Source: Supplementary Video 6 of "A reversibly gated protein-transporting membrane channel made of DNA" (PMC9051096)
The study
The authors build a large DNA origami channel (LGC) with a hinged lid, designed to be opened by DNA "key" strands and shut again by "reverse key" strands. They test it on giant unilamellar vesicles (GUVs), cell-free lipid vesicles made from POPC, with sucrose inside and glucose outside.

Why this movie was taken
It is one condition of a dye-influx assay. Cholesterol-tagged channels on GUVs were treated with key and then reverse key ("dynamically closed") without dye; Atto633, a membrane-impermeable dye, was then added outside. Companion movies show channels with the lid closed, opened or absent, and channels without cholesterol. Red is Atto633; green is the Cy3-labelled channel. Single-panel confocal view, 40x objective, 32 °C for dye assays. The printed clock (hh:mm) runs from 00:00 to 03:00 over 13 frames, about 15 min apart if evenly spaced. A scale bar is drawn, but its length is not stated for this movie.

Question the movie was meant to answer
After this treatment, how are the dye and channel signals distributed inside, around and outside the GUVs, and does this change over 3 h?

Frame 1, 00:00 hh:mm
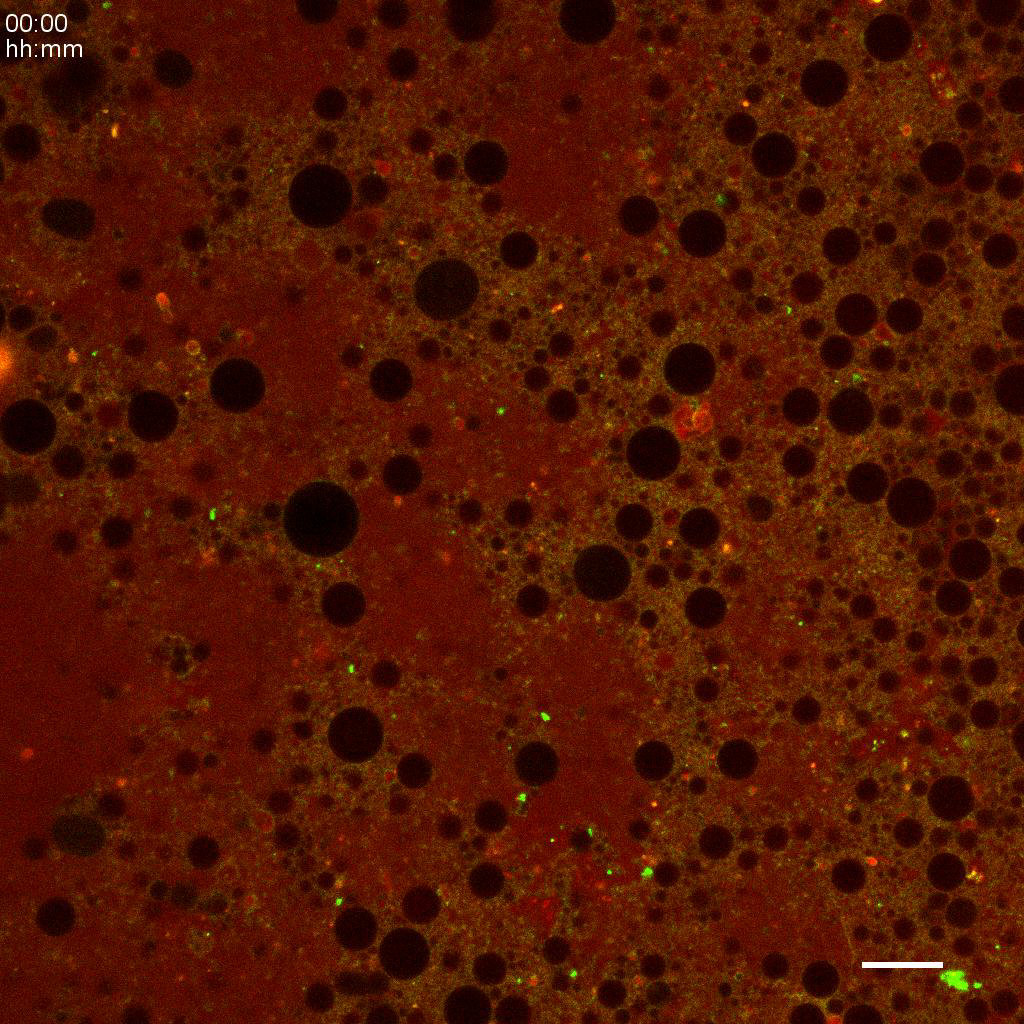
Each vesicle here is a cell-free compartment: a POPC bilayer encloses sucrose, and Atto633, which cannot cross that bilayer unaided, has been added to the glucose outside. Sucrose is denser than glucose, so the vesicles settle toward the chamber floor. The only designed way in is the DNA origami channel, whose cholesterol tags anchor it in the membrane and whose lid should open with key strands and shut with reverse keys. Both were applied before the dye, so the assay asks whether the reclosed channels, as a population, hold the dye back. A pore left open would let Atto633 diffuse down its gradient until inside matched outside.

At the start, the membranes are holding that gradient: nearly all large vesicles have dark interiors against a dye-filled exterior. Many of the smallest look less dark, possibly because out-of-focus outside dye contributes more to their signal, so they are weak evidence of leakage. Cy3-labelled channel does not form clear rims on most vesicles. It appears as a fine haze in the crowded areas between them, perhaps on tiny vesicles or lipid fragments, and as scattered bright clumps, probably aggregated origami. Exclusion at time zero cannot yet separate closed channels from slow entry or too few inserted channels.

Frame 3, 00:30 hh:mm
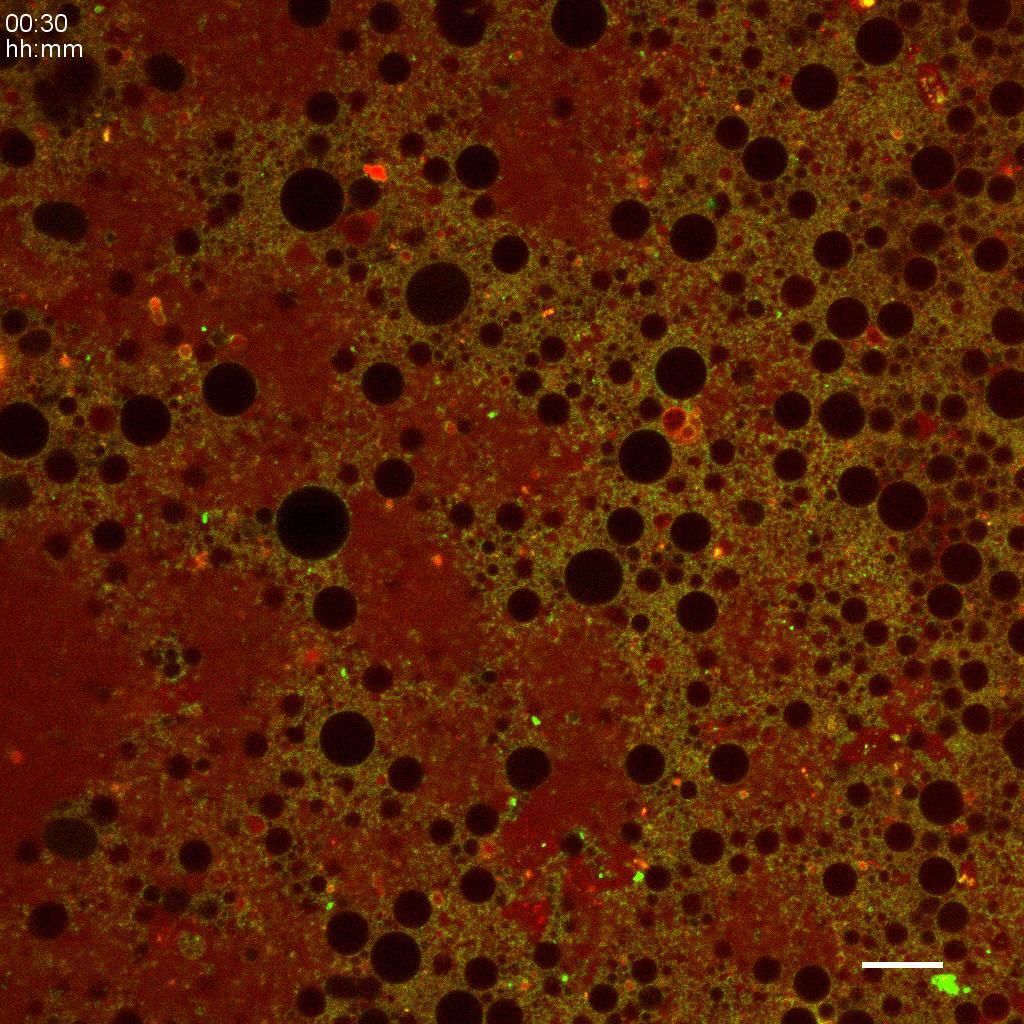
The vesicle membranes keep Atto633 out through the first half hour: the large interiors stay as dark as at the start while the outside dye holds nearly steady. This fits reclosed lids, but it is too early to tell. In the companion movie with opened channels the large vesicles are also still dark at this time, so late entry, sparse insertion and closed lids all look the same. The few small, dye-filled compartments already looked that way at time zero, so they don't show new entry.

The main change is in the Cy3-labelled channel. Its speckled signal strengthens steadily, by about half, between the crowded vesicles and spreads modestly into their margins, while broad dye-filled patches stay channel-poor. Faint channel rims now edge some large vesicles. Cholesterol-tagged channels are probably still binding lipid, or channel-coated small lipid particles are settling among the vesicles. Many small vesicles also look sharper, so a focus shift may contribute; this supports blur as the reason they looked lighter earlier.

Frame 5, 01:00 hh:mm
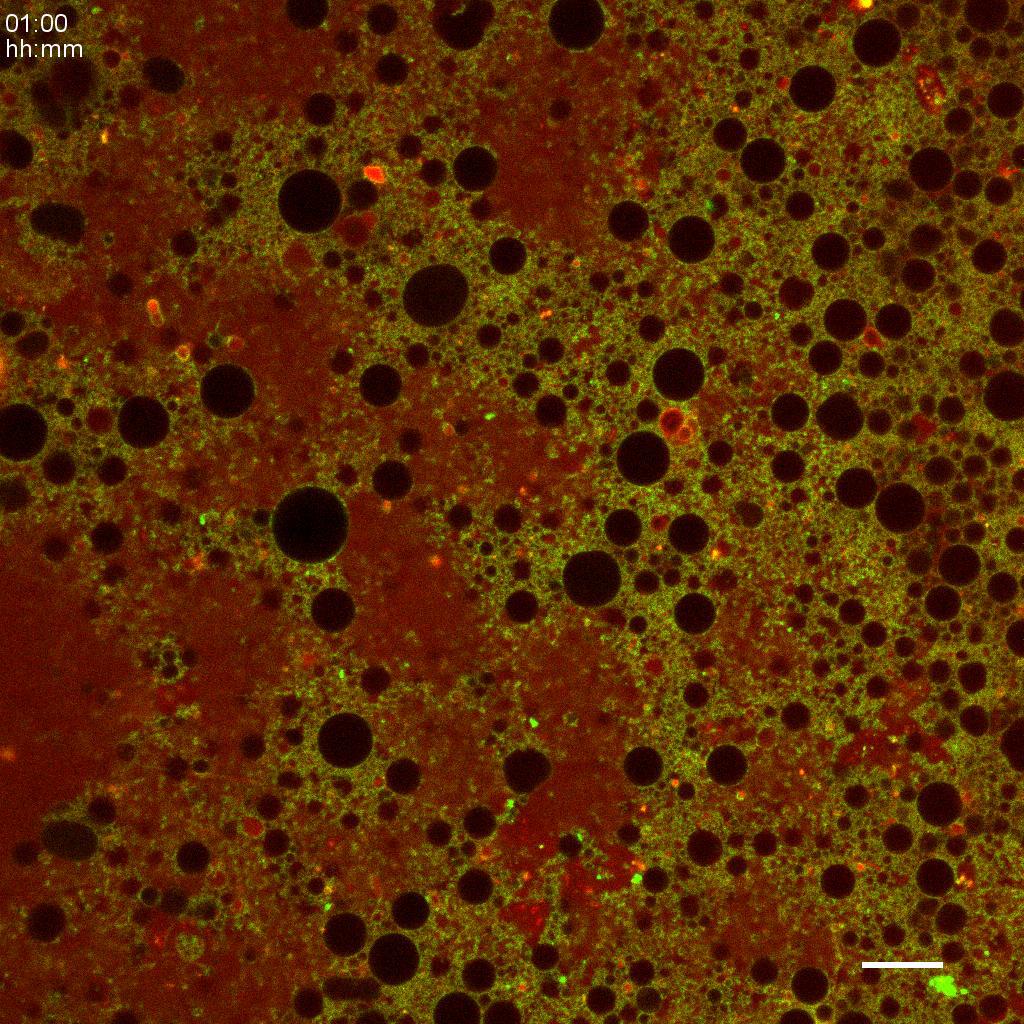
Nearly all the bilayers still hold Atto633 out at one hour: large vesicle interiors stay as dark as before, including those whose membranes now carry detectable channel. The Cy3 rims on several large vesicles have become more distinct, most clearly on the largest. This weakens sparse binding as the explanation for exclusion, at least for those vesicles, and fits reclosed lids. A rim shows only that origami is at the membrane, however; channels held by their cholesterol tags without spanning the bilayer would also admit no dye. One medium-sized vesicle in a blurred cluster is an exception: its lumen has paled from about 0.3 to 0.4 of the bath dye signal, perhaps the start of a slow leak.

Channel signal between the vesicles keeps rising, to about twice its starting level, resolving into a coarser, speckled mesh around tiny dark compartments, while the broad dye-filled patches remain comparatively channel-poor. Continued binding to small vesicles and lipid fragments, or their settling and clustering, would probably produce this; a slight focus change may contribute. A few vesicles have become less round and one is now notched, perhaps through contact with neighbours or slight water loss, yet their interiors remain dark, so their membranes still exclude dye.

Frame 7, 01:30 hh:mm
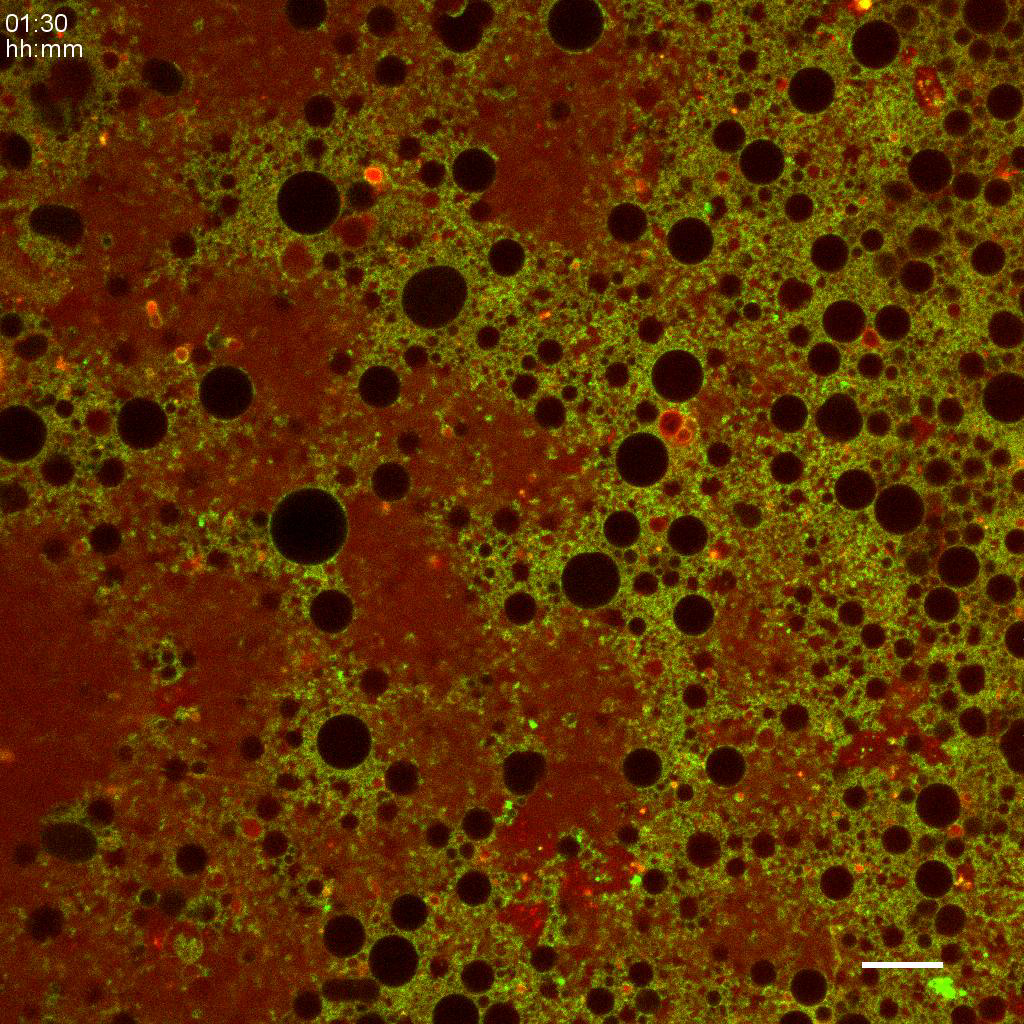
Most vesicle membranes keep the dye gradient at 90 minutes: large interiors remain as dark as before, while Atto633 persists in the channel-poor patches outside. Vesicles with visible Cy3 rims, including the largest, have not brightened, so having channel at the membrane still does not bring detectable leakage. That fits reclosed lids, though it cannot show how many of these channels span the bilayer. The exception in the blurred cluster has paled further, to about half the bath signal. Its outline has kept its size, so a slow membrane leak is likelier than shrinkage, although blur may add some light.

The channel population is still slowly redistributing. Its Cy3 signal strengthens more slowly than before in the mesh between vesicles and makes more of the large-vesicle rims visible, without spreading much into the broad patches. The vesicles keep their places relative to one another, so they are probably settled and jammed, and further binding or settling of channel-coated lipid particles explains the gain better than vesicle rearrangement. Several less-round vesicles are still deforming slowly: oval ones lengthen and the notched one is becoming two-lobed. Adhesion, overlap with a neighbour or gradual water loss could each do this. The few small dye-rich structures persist much as before, and so do not point to new dye entry.

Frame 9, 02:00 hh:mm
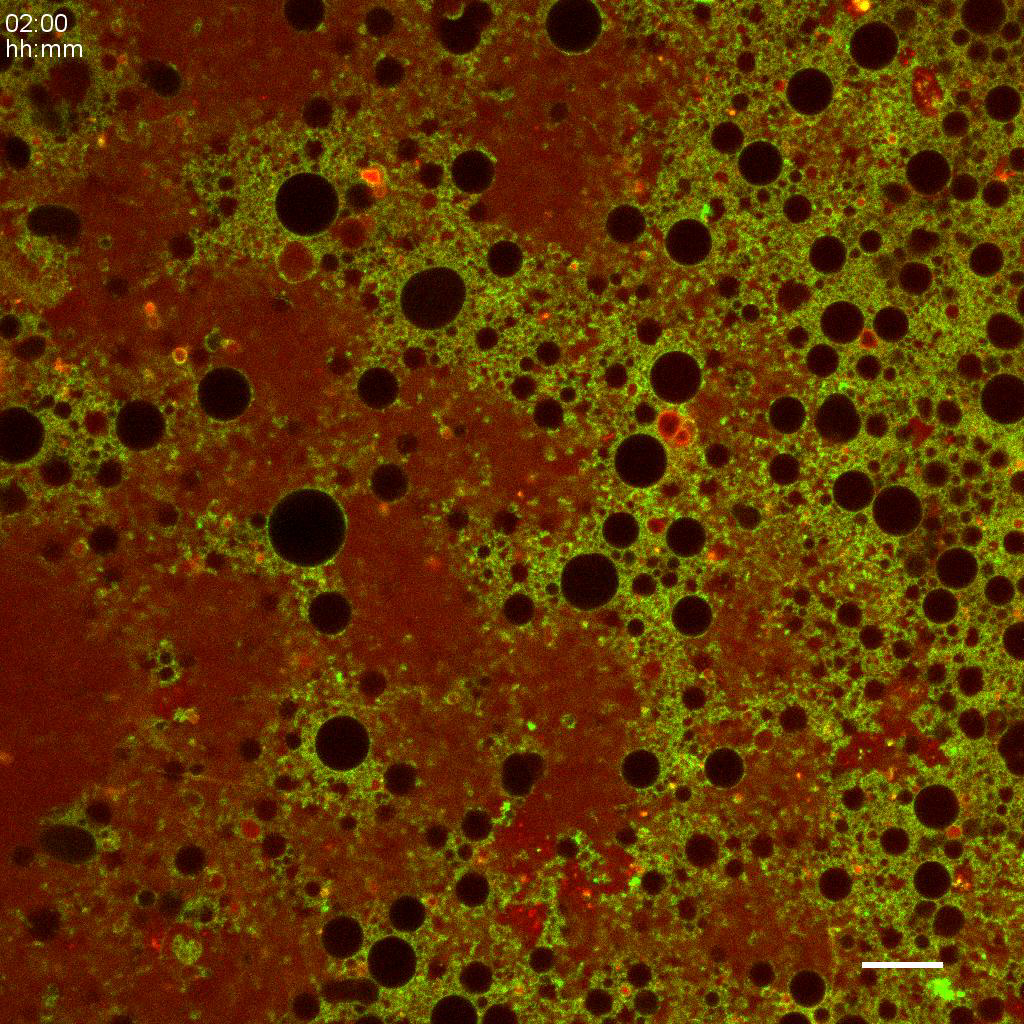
Most bilayers still hold the Atto633 gradient at two hours: large interiors remain dark, including those inside distinct Cy3 rims. Reclosed lids remain the simplest reading, but the wait has only just become long enough to test them. In the opened-channel companion the first vesicles fill around two hours, each within one 15-minute step, and nearly all the others are still dark. No vesicle here has made such a jump. The paling vesicle in the blurred cluster is at about 0.6 of the bath signal, a gradual rise that looks more like a leaky bilayer; in a study of another origami pore, slow filling over several frames was read that way (PMC6906287).

One medium-sized vesicle touching a large, round one has a clear channel rim around a dye-filled lumen. Its lumen has matched the bath since the first frame while the rim grew, so the rim does not show that channels let the dye in. A pore already open, a membrane defect or dye trapped when it formed could explain it.

The Cy3 mesh brightens modestly in the most crowded region but has levelled off in the sparser areas, where small vesicles begin to blur and fade. Channel-coated lipid particles may still be accumulating and sticking together, while the focal plane is probably starting to shift.

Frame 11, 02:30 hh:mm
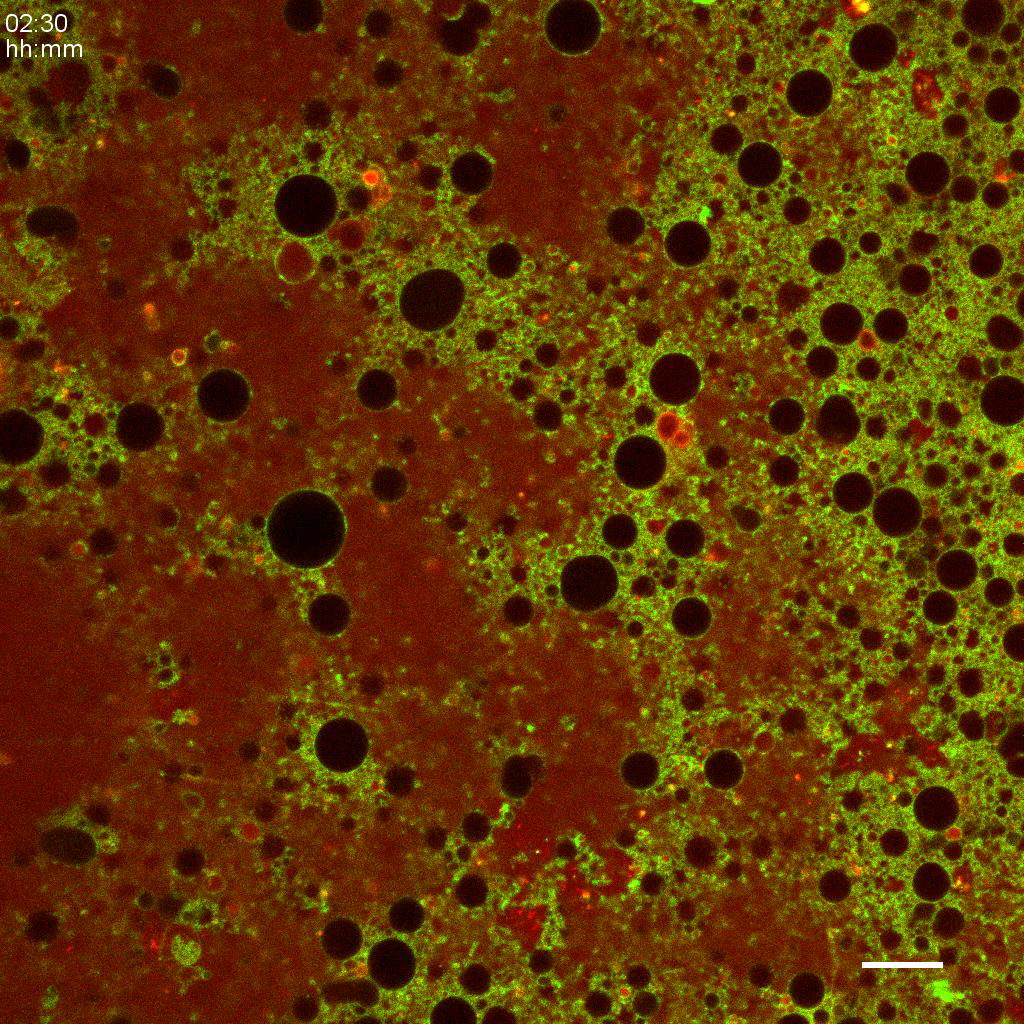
Most bilayers still hold the Atto633 gradient at two and a half hours: large interiors stay dark, including the largest vesicle, whose channel rim is now among the clearest. This exclusion now says more, because in the opened-channel companion several large vesicles, about one in six, have filled abruptly by this time, and none has here. That is expected if the lids reclosed and stayed shut, though the images cannot show how many channels span the bilayer. The rimmed vesicle that already contained dye is essentially unchanged, and the one in the blurred cluster is still paling slowly.

Many small vesicles in the channel-poor areas now look paler and smaller, with blurred edges. Medium ones have narrowed slightly, while the largest is no smaller. This size order probably reflects an upward focus shift through a settled layer rather than leakage, because a filling vesicle in the companion brightens inside an outline that keeps its size and sharpness.

The Cy3 mesh gains a little signal in the crowded region only, and grows coarser, with brighter specks between clearer gaps. Channel-coated lipid particles may still be clustering, but the focus shift could produce part of this. The vesicles they surround hardly move, as expected for a settled, crowded layer.

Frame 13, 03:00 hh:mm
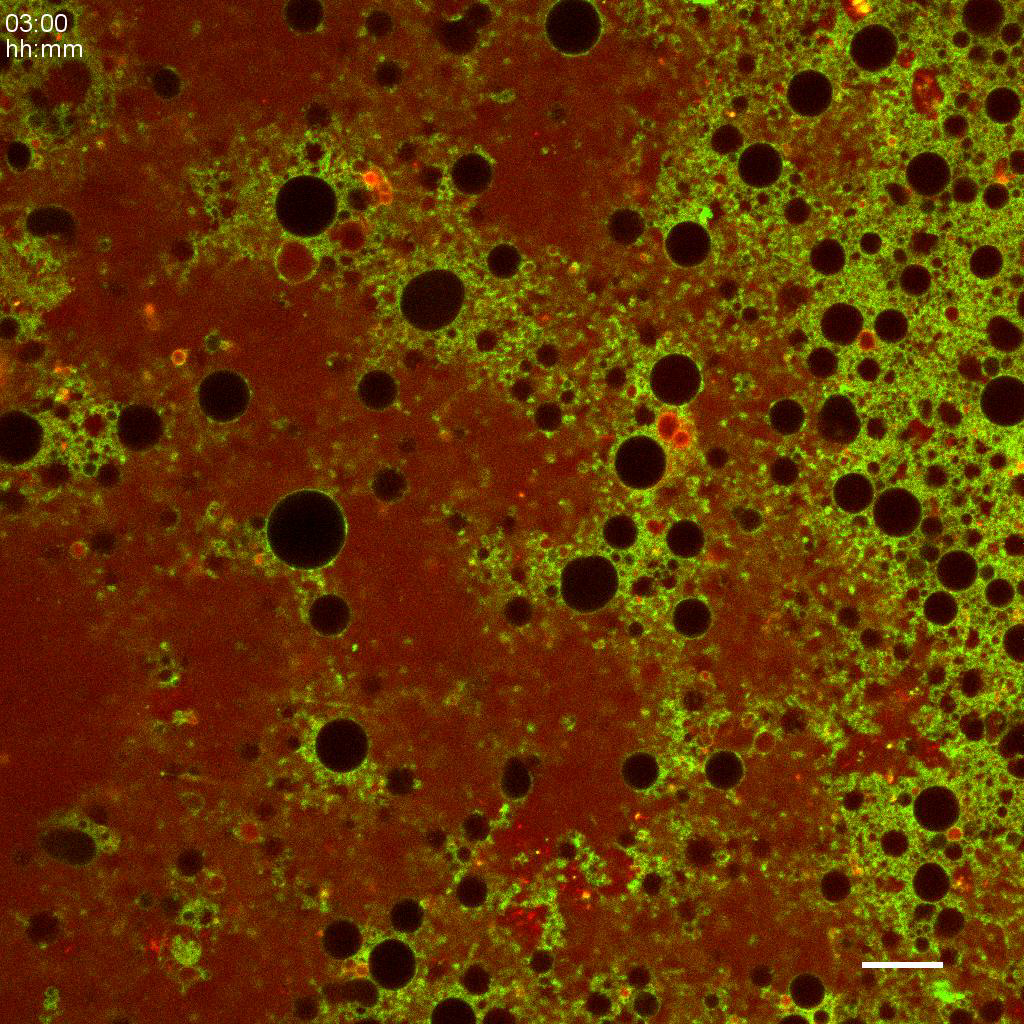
Most bilayers still hold the Atto633 gradient at three hours: large interiors, including the clearly Cy3-rimmed largest vesicle, remain dark while dye persists outside. In the opened-channel companion about a quarter of the large vesicles have filled by now, each abruptly, and in the closed-lid companion none has. This movie matches the closed one, which is what reclosed lids should produce, although spanning channels cannot be counted in either. The rimmed vesicle that held dye from the start still holds it, with no sign of new entry. The one clear exception, in the blurred cluster, has reached about 0.7 of the bath signal by a steady climb within an unchanged outline, so a slow leak through a faulty bilayer is likelier than a lid opening.

The channel layer changes unevenly. Its Cy3 signal strengthens slightly in the most crowded region, but at the margins and around some isolated large vesicles the haze thins into separate bright clumps. More small vesicles in the channel-poor areas shrink, blur and fade, and medium ones narrow, while the largest keeps its size. The focal plane has therefore probably risen above the settled layer, most noticeably on the sparser side, so some of the coarsening I attributed to clustering may be optical.

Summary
POPC bilayers separate the vesicles' sucrose lumens from a bath containing Atto633. Cholesterol-tagged DNA channels can anchor in these membranes, but a channel must span the bilayer and have an open lid to pass dye. At 00:00 nearly all large lumens excluded Atto633, and the Cy3-labelled channel was mostly a faint haze between vesicles, with scattered bright clumps. Faint rims edged some large vesicles by 00:30. By 01:00 Cy3 had doubled overall, into a mesh around tiny vesicles, and rims were distinct on several large ones, most clearly the largest. The gain then slowed, levelling off from about 01:30 in sparse areas and continuing in the crowded region. Slow binding, settling and clustering of channel-coated lipid could all contribute. From about 02:00 small vesicles in sparse areas shrank, blurred and faded, medium ones narrowed and the largest did not, which fits a rising focal plane better than filling; leakage of some remains possible. At 03:00 the rimmed large vesicles still excluded dye.

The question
The movie answers the distribution question clearly for large vesicles and partly for small ones. Atto633 stays outside nearly all large lumens from 00:00 through 03:00. Cy3-channel increases between vesicles and at many membranes without filling them. One medium-sized vesicle in a blurred cluster pales steadily, from about 0.3 to 0.7 of the bath signal, and a few compartments hold dye from the start. The companions sharpen the mechanism. With opened channels, large vesicles stay dark until about 02:00 and then about a quarter (10 of 39) fill by 03:00, each mostly within a 15-minute step or two; with closed lids none fill. No vesicle here fills abruptly, so the treated channels behave like closed ones. Exclusion before 02:00 is not informative, and non-spanning channels would still look the same.

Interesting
First, some compartments have channel rims around dye-filled lumens. The clearest, touching a large round vesicle, matched the bath from 00:00, before its rim was distinct. It could have a pore already open, a membrane defect or dye trapped early. The slowly paling vesicle differs: its outline keeps its size while its lumen gains dye over three hours. Slow filling was read as a leaky bilayer in a study of another origami pore (PMC6906287), and I favour that here with moderate confidence, since blur may contribute. Bleaching one lumen and watching for recovery would test exchange.

Second, some lipid structures carry about twice the bath's Atto633 signal, already at 00:00. Permeation alone would only equalise concentrations, so the dye probably binds lipid or aggregated DNA. Dye-bright spots also sit beside vesicles in the companion without cholesterol, where membranes lack channel rims, so anchored channel is not required. Confidence is moderate; dye with lipid alone and origami alone, plus spectral controls, would test this.

Third, one medium vesicle, round at 00:00, is flattened on one side by 00:30, notched at 01:00 and two-lobed by 01:30 to 02:00; one lobe then fades, leaving a narrower vesicle at 03:00. Several oval vesicles also elongate slowly. Adhesion, budding, water loss or an overlapping neighbour seen as focus rises could explain it; confidence is low. Faster z-stacks with a membrane dye, with and without origami, would distinguish these.

